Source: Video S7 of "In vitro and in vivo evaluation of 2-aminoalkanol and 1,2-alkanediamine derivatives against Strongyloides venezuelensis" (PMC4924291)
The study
The authors test synthetic sphingosine-related aminoalcohols and diamines on infective third-stage larvae (L3) of the parasitic nematode Strongyloides venezuelensis in culture, and on infections in mice.

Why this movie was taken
It belongs to the larval motility assay, at 24 h after adding diamine 17, a 12-carbon diamine carrying a Boc group; companion videos show 48 and 72 h. About 100 L3 per well were kept in water at 28 °C. Larvae were recorded through an inverted light microscope after 2 min of stimulation with natural light; there is no fluorescent marker. The movie opens with a title card ("Diamine 17, In vitro, 24 h") fading with a view labelled "Untreated"; the last frame is labelled "350 µM Diamine 17". The study used 1, 10, 35, 70 and 350 µM; which other doses appear is not certain from the two frames seen, so read the labels. The dark first and last frames look like fades. Frame interval and scale are not given.

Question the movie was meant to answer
At 24 h, how do larvae move without the compound and with diamine 17, and does movement depend on the dose?

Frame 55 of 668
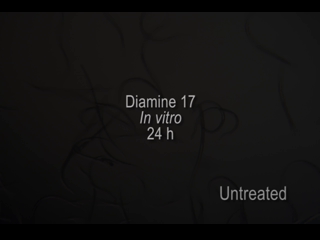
The animals here are infective third-stage larvae of *Strongyloides venezuelensis*, slender worms that in nature must find and penetrate a rodent host's skin. Known nematode anatomy explains how they move: longitudinal body-wall muscle pulls against a pressurised body cavity and an elastic cuticle. Motor neurons excite muscle on one side, largely through acetylcholine, while GABA relaxes the other, so bends travel along the body. Infective larvae do not feed, so stored reserves, mainly lipid, must pay for this movement.

The experiment asks whether 24 h with diamine 17 stops that machinery, and at what dose. Its 12-carbon chain and amine head resemble sphingosine, so it could probably disturb membranes or sphingolipid metabolism, but motility alone cannot identify the target. Lost movement could mean paralysis, energy failure or death.

The larvae now coming into view are the untreated control. Many hold deep arcs, S-bends or near-complete loops, and several cross in a loose tangle, while a few are only gently curved. Such varied bends fit flexible bodies with muscle contracting unequally on opposite sides, as expected of swimming larvae. One dim frame during the fade cannot show that they are moving, so the control's vigour has to be judged from the frames that follow.

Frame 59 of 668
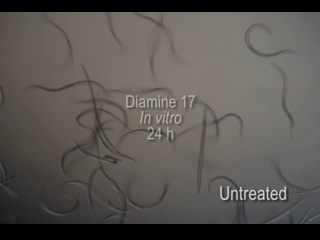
The untreated larvae are actively thrashing, so their nerves and body-wall muscle still work after 24 h in water. Near the upper left, one larva goes from a shallow curve to a deep C and partly opens again. A neighbour across the field pulls an open arc into a tight hook and holds it, while the long larva lying across the tangle changes from nearly straight to wavy. Drifting water could carry a body along, but it would hardly bend neighbours in such different ways at once. The blurred ends of several larvae also suggest fast sweeps.

Underneath, contraction is probably switching between opposite sides of each body. Stimulation by light may contribute, but no unstimulated view is available to test that.

One larva crossing the tangle stays almost straight and in place, so it may be resting, or even dead. The control is vigorous but not uniform, which matters when judging treated larvae. Without a frame interval, no beat rate can be given.

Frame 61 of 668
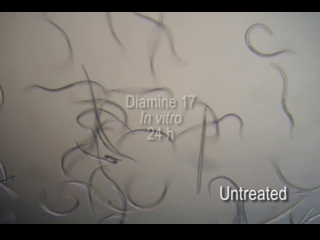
The untreated larvae show no measurable change in posture over these two frames: the hooked larva, the near-complete loop and the bodies in the tangle all keep the same bends, while the view only brightens as the title fades. This pause says little about their physiology. Independently thrashing animals would hardly all stop together, and even the smeared body ends, which look like sweeps caught during exposure, are unchanged. The likeliest reading is that one camera exposure is repeated in the video, so this interval shows neither coordinated rest nor muscle holding a sustained contraction.

The straight, rigid-looking larva beside the hooked pair cannot be called immobile from this interval either, since its actively bent neighbours look equally still. It could be resting, paralysed or dead, and only a longer stretch in which the others move around it would show whether it is motionless.

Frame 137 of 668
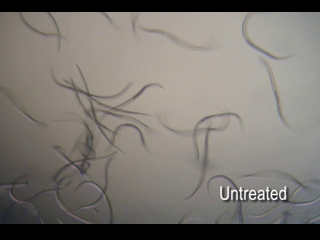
The untreated larvae swim by contracting opposite sides of the body in turn, so at 24 h motor neurons, muscle and energy supply still work in most of them. The pair near the upper right shows this best: the upper larva opens its hook, then switches between opposite curvatures, while the one below arches first to one side, then the other, before nearly straightening. Both stay roughly where they were, so this thrashing brings little net travel. In the tangle, loops form and open repeatedly around shared crossing points, where bodies probably catch on one another.

The straight larva beside the hooked pair, which I suggested might be dead, bends its free end into a deep curve and partly relaxes. It is probably alive, though neighbours could be tugging it.

Two others barely change shape: the straight larva crossing the tangle and a hooked one beside the label. They may be quiescent, stuck or dead, so the control baseline is high but not complete motility.

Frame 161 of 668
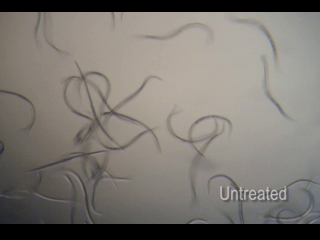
The untreated larvae keep swimming, and one now shows how a bend reverses. The larva at the top centre draws a shallow wave into a deep hook, holds it, then passes through an S-shape to arch the opposite way. That intermediate S means its two halves bend in opposite directions at once. Probably a contraction wave is travelling along the body, though its direction is unknown because the head cannot be identified. While it holds the hook, the upper-right larva opens its own and arches the other way, so each animal keeps its own timing, arguing against drifting water.

In the tangle, one body folds almost double, and the fold soon disappears. Muscle must be bending a very flexible body, with cuticle elasticity and internal pressure probably helping it straighten.

The straight larva crossing the tangle and the hooked one beside the label still hold their shapes as neighbours swing past. This strengthens the case that they are inactive, but not that they are dead.

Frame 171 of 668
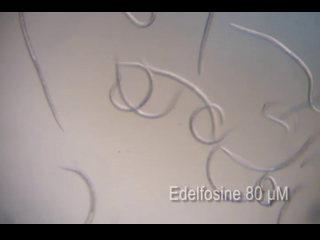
In their last moments on screen, the untreated larvae still drive fast bends. The larva at the left edge uncurls its inward hook, straightens that end and then swings it outward, making an S, while one in the tangle winds into a tight ring and holds it. The long, straight-looking larva just below the tangle bows into an arch, so its stiffness was only momentary. The straight larva crossing the tangle still does not bend.

The movie then cuts to different larvae in edelfosine at 80 µM, a treatment my notes did not anticipate and probably a reference drug. Edelfosine is an ether lipid known to insert into cell membranes and disturb lipid metabolism in other cells; whether it acts that way here is not shown. Several larvae form loops or coils, others are nearly straight, and a few blurred ends hint at movement. With one frame, these shapes could be active bends or fixed postures, so no drug effect can be judged yet.

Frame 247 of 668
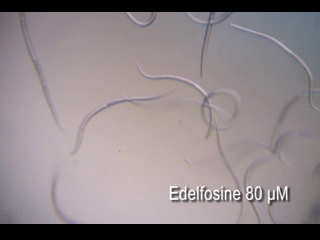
Most larvae in 80 µM edelfosine still swim, so at 24 h the drug has not shut down their nerves, muscle or energy supply. The larva that began in loops near the centre uncoils into an arch, bends the opposite way into a U, then returns to an arch. That reversal needs muscle on both sides to contract in turn. Its neighbour straightens and curves again, and bodies at the lower right sweep fast enough to blur.

Three larvae along the top and side edges behave differently: one nearly straight, one hooked and one gently wavy, all keeping their postures exactly throughout. They may be paralysed, dead or quiescent; posture cannot separate these. A fourth, the straight larva at the top, looks just as stiff but is not fixed. Its visible end swings to one side about when a neighbour's tip comes to lie against it, then back past its starting line after that neighbour has gone, and stays there. The body hardly bends, so contact may have pushed it, but weak movement of the part out of view would look the same.

Edelfosine's effect therefore looks partial at most. More larvae seem inactive than in the control, but two small fields, with larvae swimming in and out, cannot establish a difference.

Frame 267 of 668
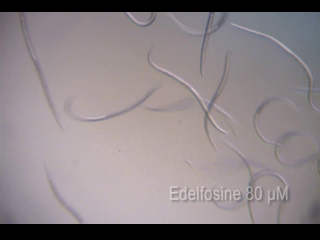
The larvae in edelfosine still pass bends along their bodies, so the drug has left the sequence of muscle contraction working in the active ones. The arched larva left of centre shows this best. Its left end curls the opposite way first, making an S, then the new bend takes over the middle until the arch has reversed. The bend therefore spreads from that end toward the other, probably as motor neurons excite successive stretches of muscle on one side while the opposite side relaxes. Which end is the head cannot be seen, so this could be forward or backward swimming.

The larvae differ in pace. The tight ring beside it opens quickly into other curves, while the larva crossing it straightens gradually, and one near the right edge holds a C after earlier sweeping. A held bend can thus be a pause in an active animal. The straight larva at the left, the hooked one at the top and the wavy one at the right have kept their postures much longer, so they remain the best candidates for inactivity. The straight larva at the top now holds still too, but its earlier swing makes it a weaker candidate.

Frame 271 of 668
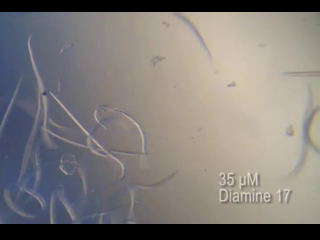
The movie now moves to different larvae, kept for 24 h in 35 µM diamine 17, and they could be either swimming or held in fixed postures. Just before the cut, the edelfosine larvae keep every bend while the view fades, which probably reflects a repeated exposure rather than a drug effect.

The diamine-treated larvae lie mostly in a loose tangle at one side, with a few outside it. One is straight along most of its length but hooked at one end, others form arcs and loops, and several nearly straight bodies lie nearby. Unequal muscle contraction could produce these bends, but a paralysed or dead larva could also keep them. Blurred bodies in the tangle may be sweeping or simply out of focus.

The crowding may come from entanglement or uneven settling, so it is not evidence of toxicity. Reversing bends would show that nerve and muscle still work at this dose.

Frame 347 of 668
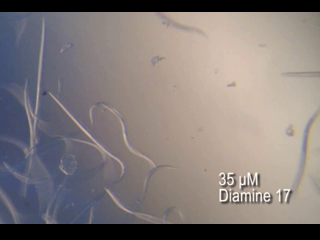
Most larvae at 35 µM diamine 17 still swim, so 24 h at this dose has not shut down their nerves, muscle or energy supply. The larva with a curled end near the centre repeatedly draws its free part inward into a C, then bends it outward into an S. Muscle on opposite sides must therefore still contract in turn. Its curled end changes only a little and stays beside a particle, probably because it is snagged there. The larvae at the top and right edges also reverse their curves, and bodies in the tangle change so much that their blur probably includes real sweeping.

Two larvae differ. The straight one with a hooked end keeps its exact posture while neighbours sweep across it, and the thin one at the right edge stays straight. Paralysis, death and quiescence would all fit, and the control also had still larvae. These few animals therefore show no clear drug effect, although a slower beat could go unnoticed.

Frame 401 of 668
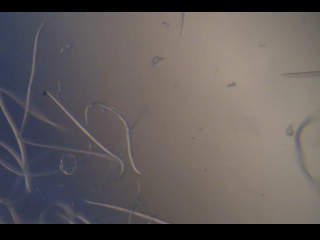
At 35 µM diamine 17, the active larvae keep cycling their bends until the view starts to fade, so the motor circuit still produces repeated contractions after 24 h. The larva at the right edge goes from a shallow S to a deep C, back to the S, then into the C again. Muscle on one side probably shortens and then gives way to the opposite side, with cuticle elasticity and internal pressure helping the body reopen. The larva with the curled end swings its free part inward, holds a C for longer, then reopens, so each animal keeps its own timing. In the tangle, the long straight larva at the upper left also bends, so its straightness was only a pause.

The hooked straight larva and the thin one at the right edge hold their shapes through all of this. That strengthens the case that they are inactive, but not that the compound killed them. At this dose, any loss of motility is partial at most.

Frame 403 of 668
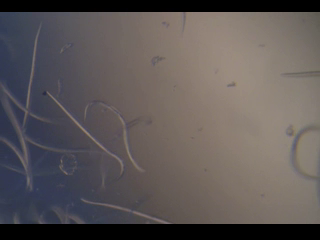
At 35 µM diamine 17, the larva at the right edge pulls from an open C into a deep U within two frames, so its muscle can still contract strongly and quickly after 24 h. Both visible arms fold toward the same side while the middle barely shifts. Muscle along the inner side of the bend is probably shortening as the outer side relaxes and stretches. Nearby particles stay put, so a current did not fold it.

Other larvae change less over the same moment: the one with the curled end opens its free part slightly, and bodies in the tangle shift their curves separately, which suggests each is at its own stage of the swimming cycle. The hooked straight larva and the thin one at the right edge remain unchanged, but so short an interval adds little to the case that they are inactive.

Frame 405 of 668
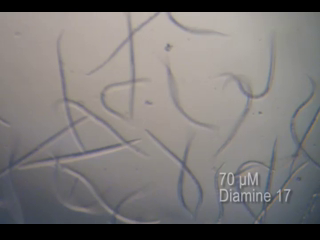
The movie now jumps to different larvae, kept for 24 h in 70 µM diamine 17, twice the previous dose, so the change in posture across the cut is not a response by the same animals. Some larvae form hooks, S-bends or arches, while several on the left and at the top lie nearly straight.

Active larvae could make these curves by contracting opposite sides unequally, and straight bodies could simply be between bends. Equally, paralysed or dead larvae could keep either shape, because the cuticle and internal pressure help hold a body's form. The best hints of movement are the faint, smeared ends of the larva near the centre and of the hooked pair to its right, which suggest fast sweeps during exposure, although tips lying out of focus would look similar.

Straightness alone therefore does not show that the higher dose relaxed the muscle. Reversing bends would show that the motor system still works, whereas unchanged postures in many larvae would point to a stronger effect than at 35 µM.

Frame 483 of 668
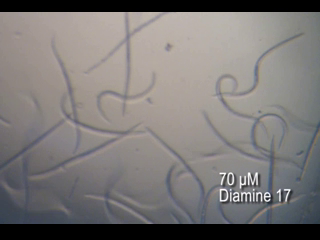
Many larvae in 70 µM diamine 17 still swim, so doubling the dose has not abolished motor control at 24 h. The hooked larva crossing an upright straight one closes into a loop and reopens three times, then ends as an S, so its contractions are rhythmic. On the left, an arched larva passes through an S and bends the opposite way, so muscle on both sides must still contract in turn. The long larva below it alternately bows and straightens. Near the right side, one body briefly folds almost double. At the upper right, a larva looped over its neighbour's bent middle reaches along that neighbour to its tip, then coils around it.

At least four others stay straight or gently bent: two at the top, one reaching the left edge and one beside the label. The left-edge one tilts and the upright one shifts slightly, perhaps moved by larvae crossing them. They may be paralysed, dead or quiescent. The upright larva on the left warns against the first two: it stays nearly straight for most of this interval, then bends at its lower end near the close, so stillness at this dose can be a pause. Straight larvae seem more numerous than at 35 µM, which hints at a partial dose effect, but these small fields cannot establish it.

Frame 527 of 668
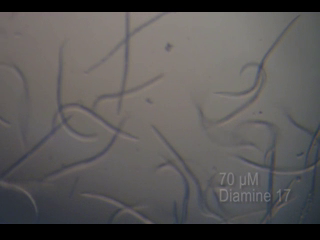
At 70 µM diamine 17, some larvae can still combine their bends into real travel, so 24 h of exposure has spared coordinated movement in them, not just twitching. Near the upper right, the larva coiled around its neighbour's tip opens the coil, lays that end along the neighbour's body and advances beside it, with the rest of its body following. Propagating contractions probably push against the neighbour, giving better grip than water alone. Nearby particles stay put, so a current is an unlikely cause.

The upright larva on the left, which had just begun to bend after a long straight pause, now curves deeply one way and then the other. Being pushed would hardly reverse it like that, so its own muscle is working on both sides and its earlier stillness was not paralysis. Beside it the arched larva reverses its curve, the one crossing the other upright larva tightens into a hook, then nearly straightens, and the long larva below bends one end upward.

The diagonal larva at the top and the one reaching the left edge stay straight, and the one beside the label bends little. The upright larva at the top shifts its lower end slightly, perhaps pushed by its moving neighbour. Any dose effect still looks partial: a few larvae seem inactive among vigorous swimmers.

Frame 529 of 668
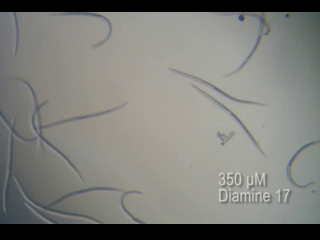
The movie now cuts to different larvae, kept for 24 h in 350 µM diamine 17, five times the previous dose, so none of the change across the cut is a response by the same animals. Two larvae near the centre lie side by side in gentle curves, others form open arcs, a C or hooks, and several cross in a loose group at the left.

Most bodies have crisp edges, with few of the smeared ends seen among swimmers at 70 µM. That could mean slower movement or paralysis, but sharper focus or a pause would look the same. The bends do not settle it either: living muscle can hold them, and so can an immobile body. The bodies look intact, so no gross damage is evident, although poisoning of nerve, muscle or membranes need not show at this scale.

An angular particle below the central pair could be precipitated compound, which would lower the dissolved dose, or simply debris. Unchanging postures across most larvae would be the first clear sign of motor failure.

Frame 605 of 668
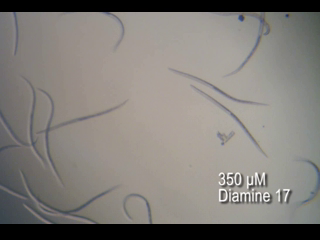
Even at 350 µM diamine 17, about half of the visible larvae still swim, so 24 h at this dose has not abolished nerve and muscle function throughout the group. The larva at the right edge reverses its curve repeatedly, one full cycle taking about 42 frames. Each new bend appears first at its lower end and spreads upward while the body creeps toward that end, so bends still travel in order. In other nematodes, forward swimming works this way, so the lower end is probably the head. The larva at the top passes between a hook and an S. In the left group, two crossing larvae repeatedly bend, part and cross again, and the hooked larva at the bottom opens, then curls into a near loop. The crisp edges I noted before were therefore no sign of general paralysis.

The lower larva of the central pair moves only its upper tip, first toward its partner until they touch, then the other way, then back, an excursion of roughly a fifteenth of its length. Its muscle can therefore still contract locally, but weakly. Its partner, the larva at the upper right, the straight one at the upper left and a curved one below the left group hold their shapes, and the one pointing out of that group drifts slightly. They may be paralysed, dead or quiescent. This larger inactive share suggests a partial dose effect, though one small field cannot establish it.

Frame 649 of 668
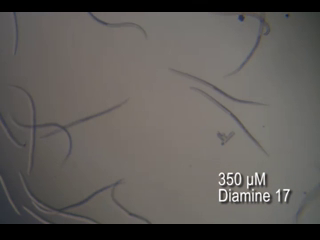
The active larvae at 350 µM diamine 17 still make deep, alternating bends as the view begins to fade, so their motor circuit and muscle keep working at the highest dose. In the left group, one larva tightens into a hook, reopens and swings its upper end across its neighbour to form an S, while that neighbour straightens. The one at the bottom unwinds its loop through an S and bends the opposite way, and the larva at the right edge reverses repeatedly.

The lower larva of the central pair repeats its small tip swing: the upper tip leans toward its partner, straightens, then starts to curl away again. Nothing visibly touches that end now and the partner does not move, so this is probably its own weak, rhythmic contraction, confined to one end while the rest of the body lies quiet. The animal is very likely alive but sluggish. Its partner, the larvae at the upper left and upper right, and the curved one below the group hold their shapes; the one pointing out of the group shifts slightly, perhaps nudged.

Diamine 17 therefore seems to reduce participation rather than stop swimming at 24 h, though these small fields leave dose dependence unproven.

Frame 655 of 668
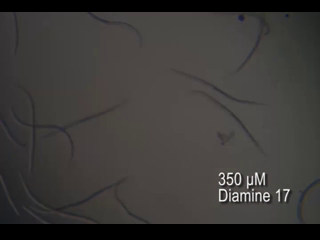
At 350 µM diamine 17, some larvae are still bending as the view fades, so their muscle remains able to contract. The larva at the right edge deepens a shallow arc into a C, and the one at the top draws its free end further round into a hook. A crossing larva in the left group reshapes its curve only slightly.

The lower larva of the central pair bends its upper end further, continuing the slow curl noted before, while the angular particle beside it stays put. That makes a current or chance nudge less likely and strengthens the case that this animal is alive, with motor activity that is weak but not lost. Its partner stays almost unchanged, as does the larva at the upper left. The one at the upper right may straighten its lower tip slightly, but the dimming hides thin ends, so I cannot call it active. Stillness over so short an interval adds little evidence of paralysis or death.

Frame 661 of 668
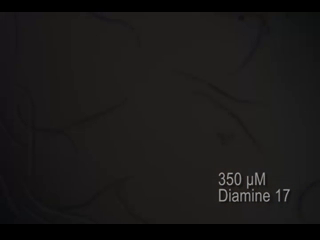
At 350 µM diamine 17, a few larvae keep bending until the fade hides them, so their body-wall muscle is still contracting in the last usable view. In the lower left group, the larva whose free end was nearly straight bends it into a shallow S, with the tip turning outward. Opposite sides are probably shortening at different points along that end. Above it, the larva crossing its upright neighbour shifts its middle and draws its left end slightly inward, while the upright one holds its line.

The lower larva of the central pair shows no clear further curl. Its slow contraction may have paused, but the dimming hides its thin tip. Its partner and the larva at the upper right also keep their shapes, which over so short an interval cannot separate rest from paralysis or death. The reading remains reduced participation at most, with swimming persisting at the highest dose.

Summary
Infective *Strongyloides* larvae swim by contracting opposite sides of the body in turn. Motor neurons probably drive these bends, stored reserves pay for them, and internal pressure and the elastic cuticle help the body reopen. No frame interval is given, so times are frame numbers, and each condition shows different larvae.

- Untreated (55 to about 170): most larvae thrashed and reversed their bends, each with its own timing, though a couple stayed still.
- Edelfosine, 80 µM (171 to about 269): most larvae swam, and one passed a bend along its body; three kept their postures exactly, and a fourth, stiff-looking one only swung aside and back.
- Diamine 17, 35 µM (271–403): active larvae cycled repeatedly between C and S shapes, and two stayed still.
- 70 µM (405–527): many swam, one travelled along a neighbour, and one that had lain straight began to bend. At least three or four stayed nearly straight.
- 350 µM (529–661): about half swam. Most others held their postures, though one repeatedly swung one tip.

Swimming therefore persisted in every condition. The frames cannot separate quiescence, paralysis and death in still larvae.

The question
The movie answers partly. At 24 h, most untreated larvae swim vigorously (frames 59–171), and diamine 17 does not abolish swimming at any dose shown. Its clearest effect is at 350 µM. The share of larval outline that had moved to a new place 12 frames later was about 54% in the control, 44% at 35 µM, 34% at 70 µM and 18% at 350 µM, with edelfosine at 31%. The fall to about a third of control at 350 µM held for every setting tried; the step from 35 to 70 µM is not secure. Participation falls more clearly than tempo: one control larva took about 36 frames per bending cycle and one swimmer at 350 µM about 42.

It does not prove dose dependence: each condition is one small field, larvae cross its edges, and crowding differs. Rates per second cannot be given, and doses of 1 and 10 µM were not seen. The untreated and edelfosine clips are also the ones used in the companion 24 h movie for diamine 18, so they are not a separate control for this compound.

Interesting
1. At 350 µM, vigorous swimmers lay in the same field as still larvae (529–649), while at 70 µM a larva that had stayed nearly straight for about 60 frames then bent both ways (467–527). Some stillness is therefore only a pause. Larvae may differ in uptake, cuticle permeability, energy reserves or arousal. I am fairly sure of the split, but not of its cause, since controls also included still larvae. Tracking individuals through 72 h, with touch, a viability dye and washout, would separate rest, reversible paralysis and death.

2. At 350 µM, one larva of the central pair swung one tip to and fro by roughly a fifteenth of its length while the rest of its body hardly moved (541–655), at a pace not much slower than a full swimmer nearby, whose bends still travelled along its body. Rhythm may survive after bending has become weak and confined to one end, or the animal may simply be resting. I have low confidence from one larva. Head-tail identification, timed curvature tracking and touch stimulation would test this.

3. At 70 µM, a larva reached along its neighbour to the tip, coiled round it, then uncoiled and advanced along the body (457–527). The solid body may provide traction that water lacks, so swimming in water could understate the ability to crawl. I have moderate confidence in the travel, less in the mechanism. Comparing movement in water, agar and micropillar arrays, plus skin-penetration assays, would test it.

